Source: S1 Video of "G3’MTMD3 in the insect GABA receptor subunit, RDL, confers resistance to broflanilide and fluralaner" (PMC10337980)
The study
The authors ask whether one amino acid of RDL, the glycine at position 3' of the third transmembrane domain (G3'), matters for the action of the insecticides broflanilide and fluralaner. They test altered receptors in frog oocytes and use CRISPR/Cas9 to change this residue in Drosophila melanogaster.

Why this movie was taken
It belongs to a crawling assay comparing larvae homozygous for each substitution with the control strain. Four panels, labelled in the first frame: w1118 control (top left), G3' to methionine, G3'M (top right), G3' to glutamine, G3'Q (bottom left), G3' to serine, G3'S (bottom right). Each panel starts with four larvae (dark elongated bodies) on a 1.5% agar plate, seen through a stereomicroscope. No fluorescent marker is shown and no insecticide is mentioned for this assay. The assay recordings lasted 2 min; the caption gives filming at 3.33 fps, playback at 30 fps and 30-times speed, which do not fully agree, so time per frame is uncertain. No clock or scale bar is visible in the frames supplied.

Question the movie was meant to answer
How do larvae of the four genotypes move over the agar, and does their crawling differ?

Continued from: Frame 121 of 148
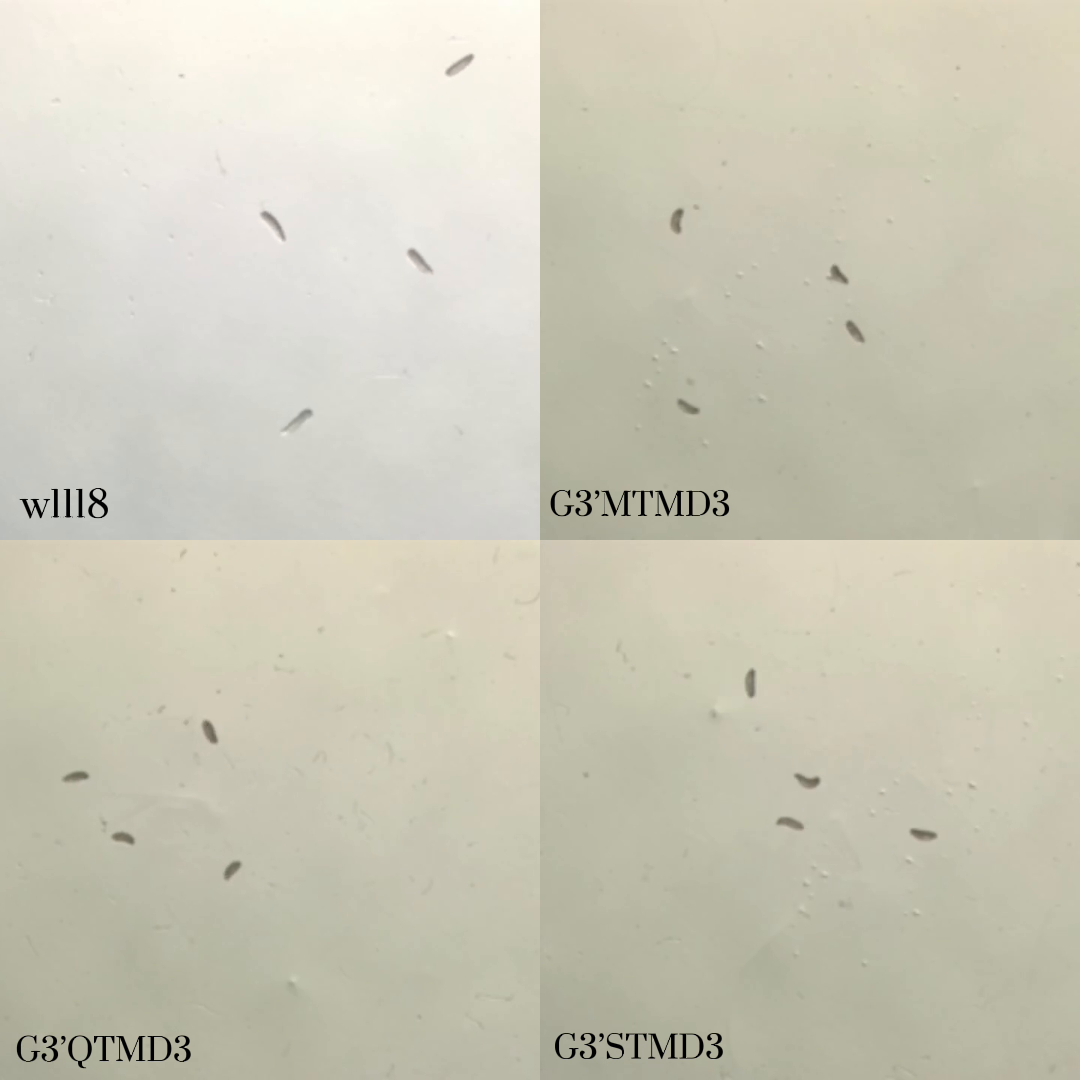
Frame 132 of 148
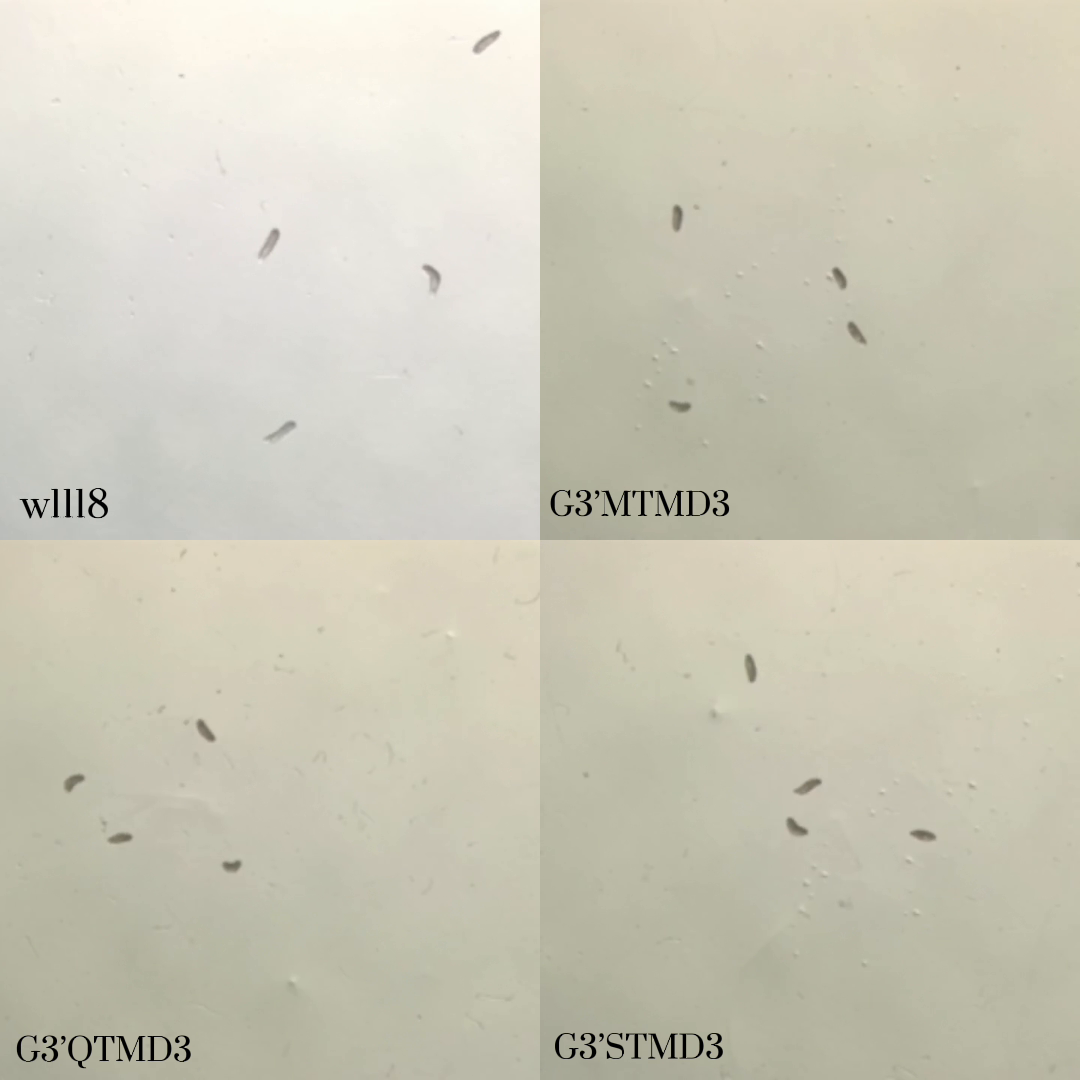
The control larvae alternate again between propulsion and quick steering. One hooks its front end abruptly midway through, and its rear comes into line within a few frames, leaving it straight about 70 degrees off its old axis. Because it crawls before and after the turn, it still shifts a little over half a body length. Another runs slightly more than half a length before its front end bends, and this turn is still unfinished. The other two keep running, gaining about 60% and a full length.

The G3'S larvae show the same contrast within one genotype: one stays fairly straight and advances about half a length, two fold and re-extend on new headings almost in place, and one of these then bends again. One G3'Q larva also hooks and reopens without a run, while another tightens into a U. Two G3'M larvae unbend without travelling; a third shifts about a third of a length while straightening and curving again, and the fourth stays straight and nearly still.

The quickest mutant bodies swing about 30 degrees in three frames, matching one control's turn but only half the 60 degrees of the other. Mutant muscle can therefore bend at a pace seen in controls, but slower or weaker contraction is not excluded. A fault in starting or repeating trunk waves, perhaps from altered RDL inhibition, or low drive also fits.

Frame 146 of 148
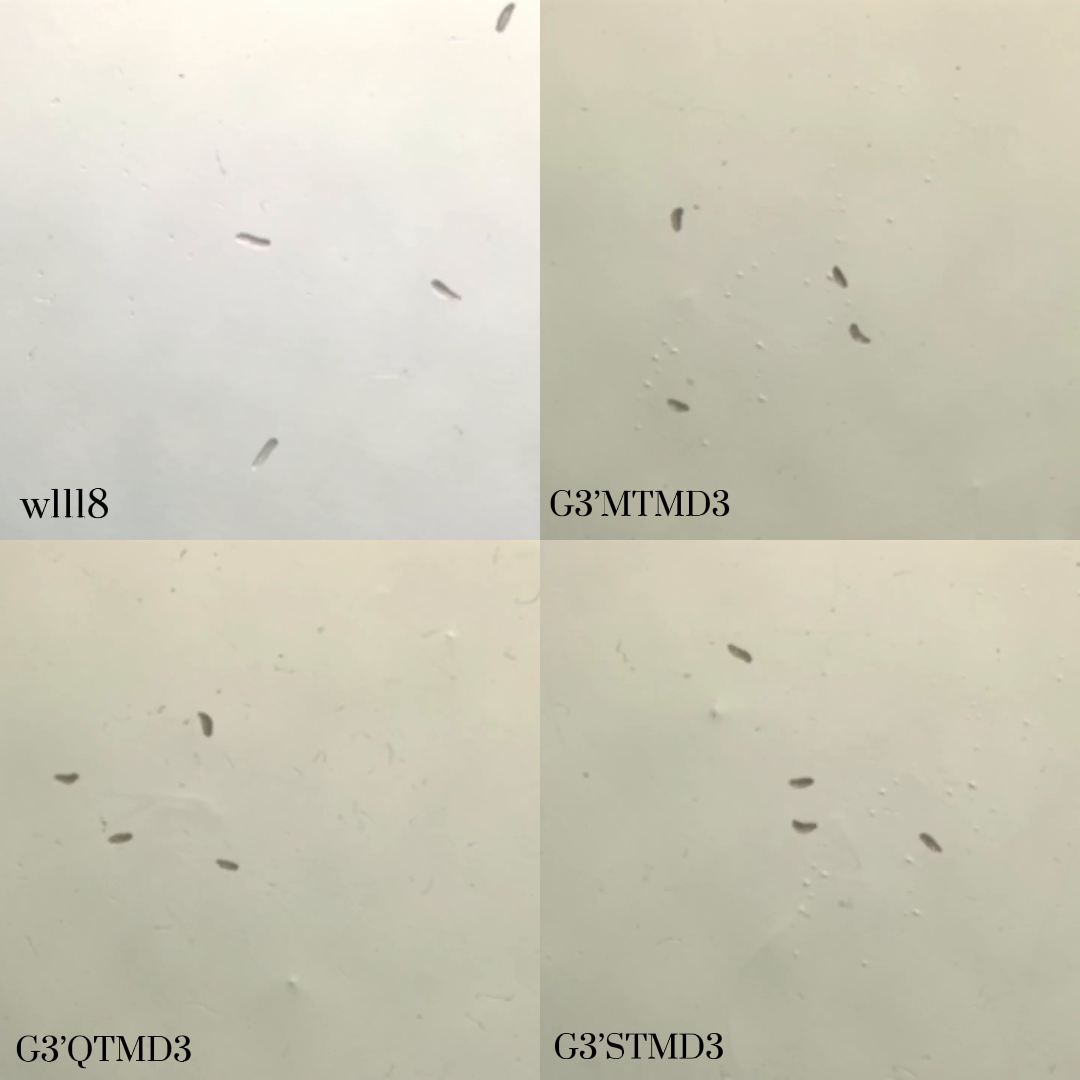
The control larvae keep crawling while they steer. One travels down its old line, folds into a J and then a U midway through, and lies straight by the end, roughly 70 degrees off its old axis. The larva whose turn was unfinished straightens, then bends its front end to the opposite side and re-extends there, so left and right body-wall muscles are recruited in quick succession. The other two curve yet gain about three-quarters to one body length, one almost reaching the field's edge.

One G3'S larva matches this pattern best, gaining over half a length while turning, and another bends, straightens and gains about 40%. In G3'Q, one larva unfolds almost in place and another reverses its curve with about a third of a length gained. G3'M larvae bend or open without travel.

Overall, all genotypes bend and recover, but sustained travel is strongest in controls, intermittent in G3'S and scarce in G3'Q and G3'M. Altered RDL inhibition that makes trunk waves rarer or weaker would fit, but crawling alone, with four larvae each, cannot exclude low drive or poor condition.

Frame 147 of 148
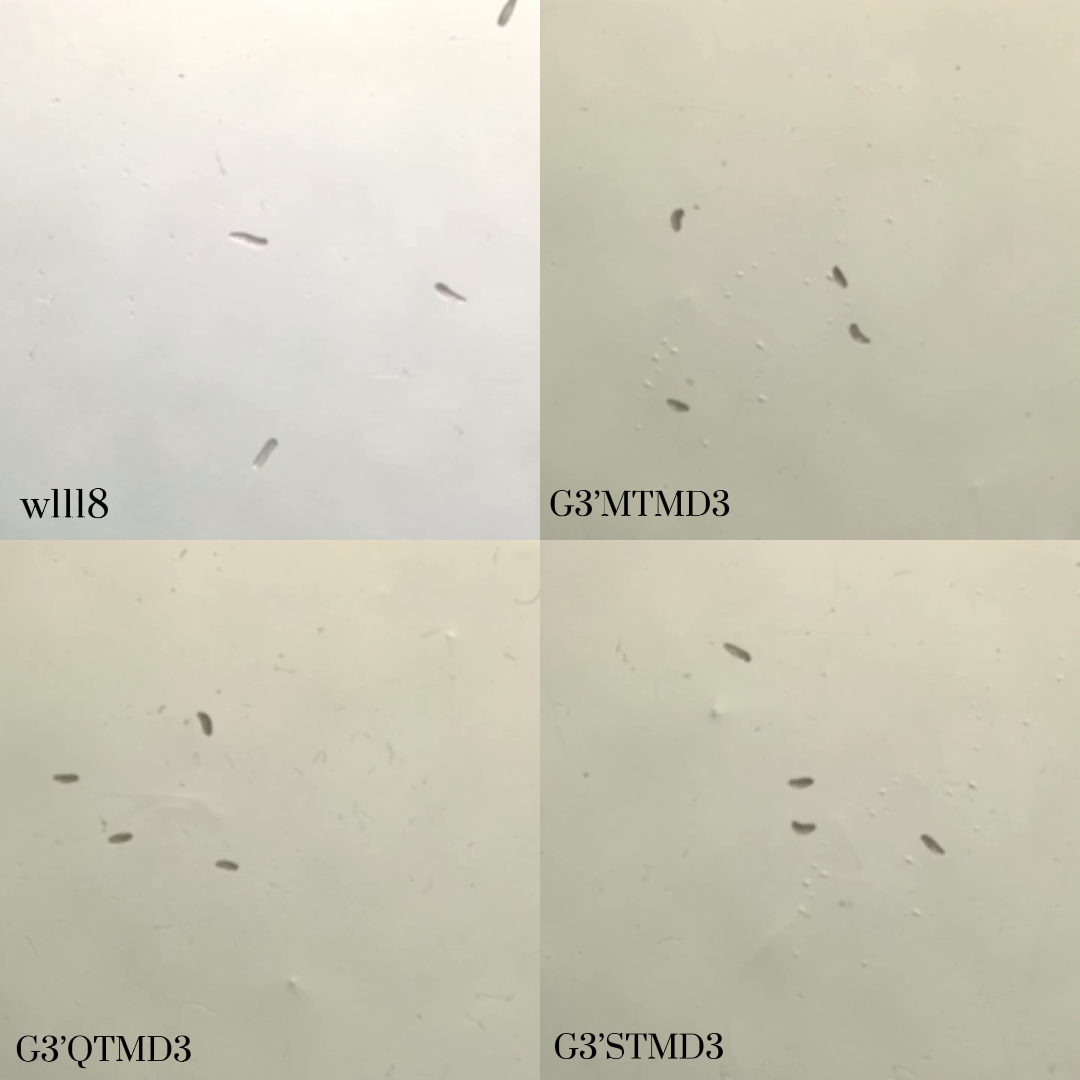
The control larvae keep running, and this single-frame step catches different parts of a stride. In one, the leading end reaches forward more than twice as far as the rear follows, so the body lengthens by about a tenth. That fits the front segments relaxing and extending as a contraction wave finishes. In another, front and rear advance together by about an eighth of a body length with no change in length, so a whole stride's progress can fall within one frame. A third is leaving the field's edge, and the fourth barely moves.

One G3'S larva slims and extends in the same way as the first control, by a similar fraction of its length, and a second edges forward, which suggests G3'S stride mechanics can be close to normal when these larvae do crawl. One G3'Q larva flattens its curve with almost no travel, and the G3'M larvae do not visibly change.

So short an interval cannot compare genotypes, and a still G3'M larva may simply be between strides. It leaves the earlier contrast standing, with rarer or weaker waves under altered RDL inhibition a plausible but untested cause.

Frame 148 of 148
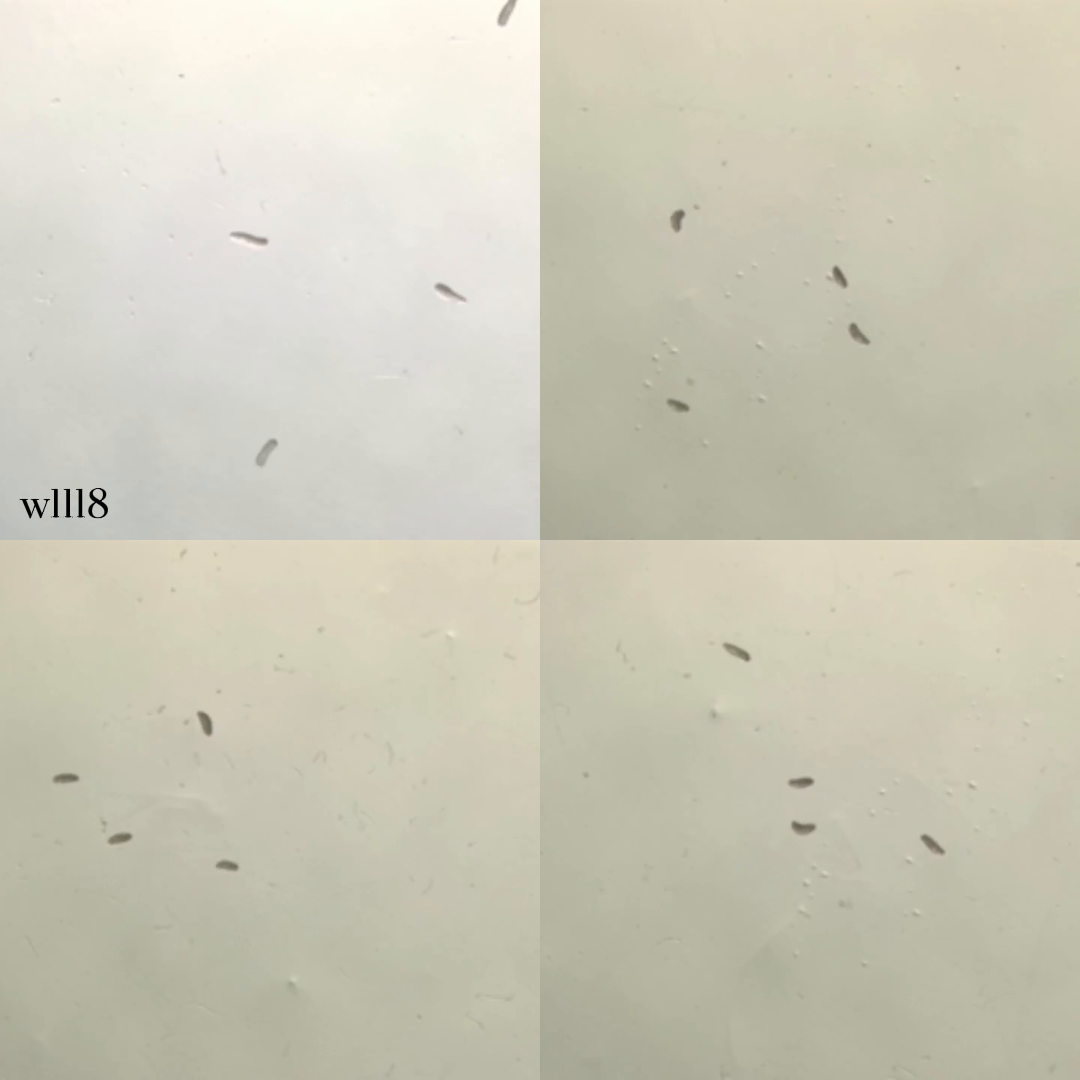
The larvae barely change over this last single-frame step, so it captures posture rather than travel. The control larva nearest the bottom of its plate shortens slightly and takes on a gentle curve, as would fit body-wall muscle contracting more on one side within a stride or at the start of a bend. The other controls in view hold their positions almost exactly, as do the G3'M, G3'Q and G3'S larvae, beyond changes too small to interpret.

Even the controls look nearly still over so short a step, which shows that momentary stillness is no sign of a motor defect. The difference between genotypes rests on the accumulated travel: sustained in controls, intermittent in G3'S and scarce in G3'Q and G3'M. Altered RDL inhibition of the central circuits that start or repeat trunk waves remains a plausible cause, but crawling alone cannot separate it from low drive or poor general condition.

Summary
Larvae crawl by repeating tail-to-head waves of body-wall contraction and turn by bending the front end, with central circuits setting the timing. From other work, RDL channels carry GABA's inhibition in those circuits. Timing is uncertain, so I use frame numbers. All genotypes move by frame 5, so none is paralysed. By frame 28 the controls link runs to turns. Two controls collide, stay in contact for about 25 frames (38–63), then leave on nearly reversed headings. One control's deep fold at frame 79 opens into a run by frame 89, and one is leaving the field by frames 147–148. Mutants also bend, often in both directions, but frequently reopen almost in place. By frame 148, net displacement is roughly 2 to 9 body lengths in controls, 1 to 4 in G3'S, and 1 to 3 in G3'Q and G3'M. Controls advance in pulses about every third frame, each probably a stride; such pulses are fewer and smaller in mutants. Altered inhibition that makes waves rarer or weaker could explain this, but no neurons or segmental contractions were resolved.

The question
Crawling differs, and the movie answers this partly. Controls combine sustained runs with quick turns and disperse widely; G3'S larvae run intermittently; G3'Q and G3'M larvae mostly bend, pivot or stay near their starting places. Frames 1, 28, 79, 121 and 148 show the divergence, and frames 79–89 show a control turn leading into a run. The mutant deficit remains when travel is scaled to body length. One looping control ends only about two lengths from its start, overlapping the mutants, but path length separates them: at least 6.5 lengths in every control against at most 5.5 in any mutant. G3'Q and G3'M cannot be ranked reliably. Four larvae per genotype and uncertain timing prevent speed estimates, and the cause remains open.

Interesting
1. Mutants bend and recover but seldom run afterward, and their strides look both rarer and smaller. Well-aligned controls make about 30 to 36 forward pulses per 100 frames, each near 12% of body length; the best G3'S larva makes about 17 and the other mutants 0 to 11, mostly at 7 to 9%. Steering may tolerate altered RDL better than wave generation does. The dissociation is fairly clear, its cause uncertain, and sampling near the stride rate could distort counts. High-magnification tracking could measure waves and stride length; calcium imaging in isolated nerve cords could separate central rhythm from drive and muscle, and a touch stimulus could test low drive.

2. Larvae of all three mutants look about a fifth to a quarter shorter than controls from frame 1, G3'S included. Slower growth, sustained muscle contraction or different magnification could explain it. I am fairly sure they appear shorter, but not why. Age-matched larvae with a scale bar, measured before and after muscle relaxation, would help.

3. G3'S, whose serine side chain is the smallest of the three, retains the most travel, yet individuals within each genotype vary. Side-chain bulk may grade the cost. In other work, a glycine-to-methionine change in this helix (G335M, probably the same residue) killed homozygotes before adulthood while a smaller alanine was tolerated (PMC11122182), which fits. This stays tentative. Larger samples, additional substitutions, GABA responses of the same receptors in oocytes, and crosses to a deficiency or Rdl rescue would test it and expose off-target effects.

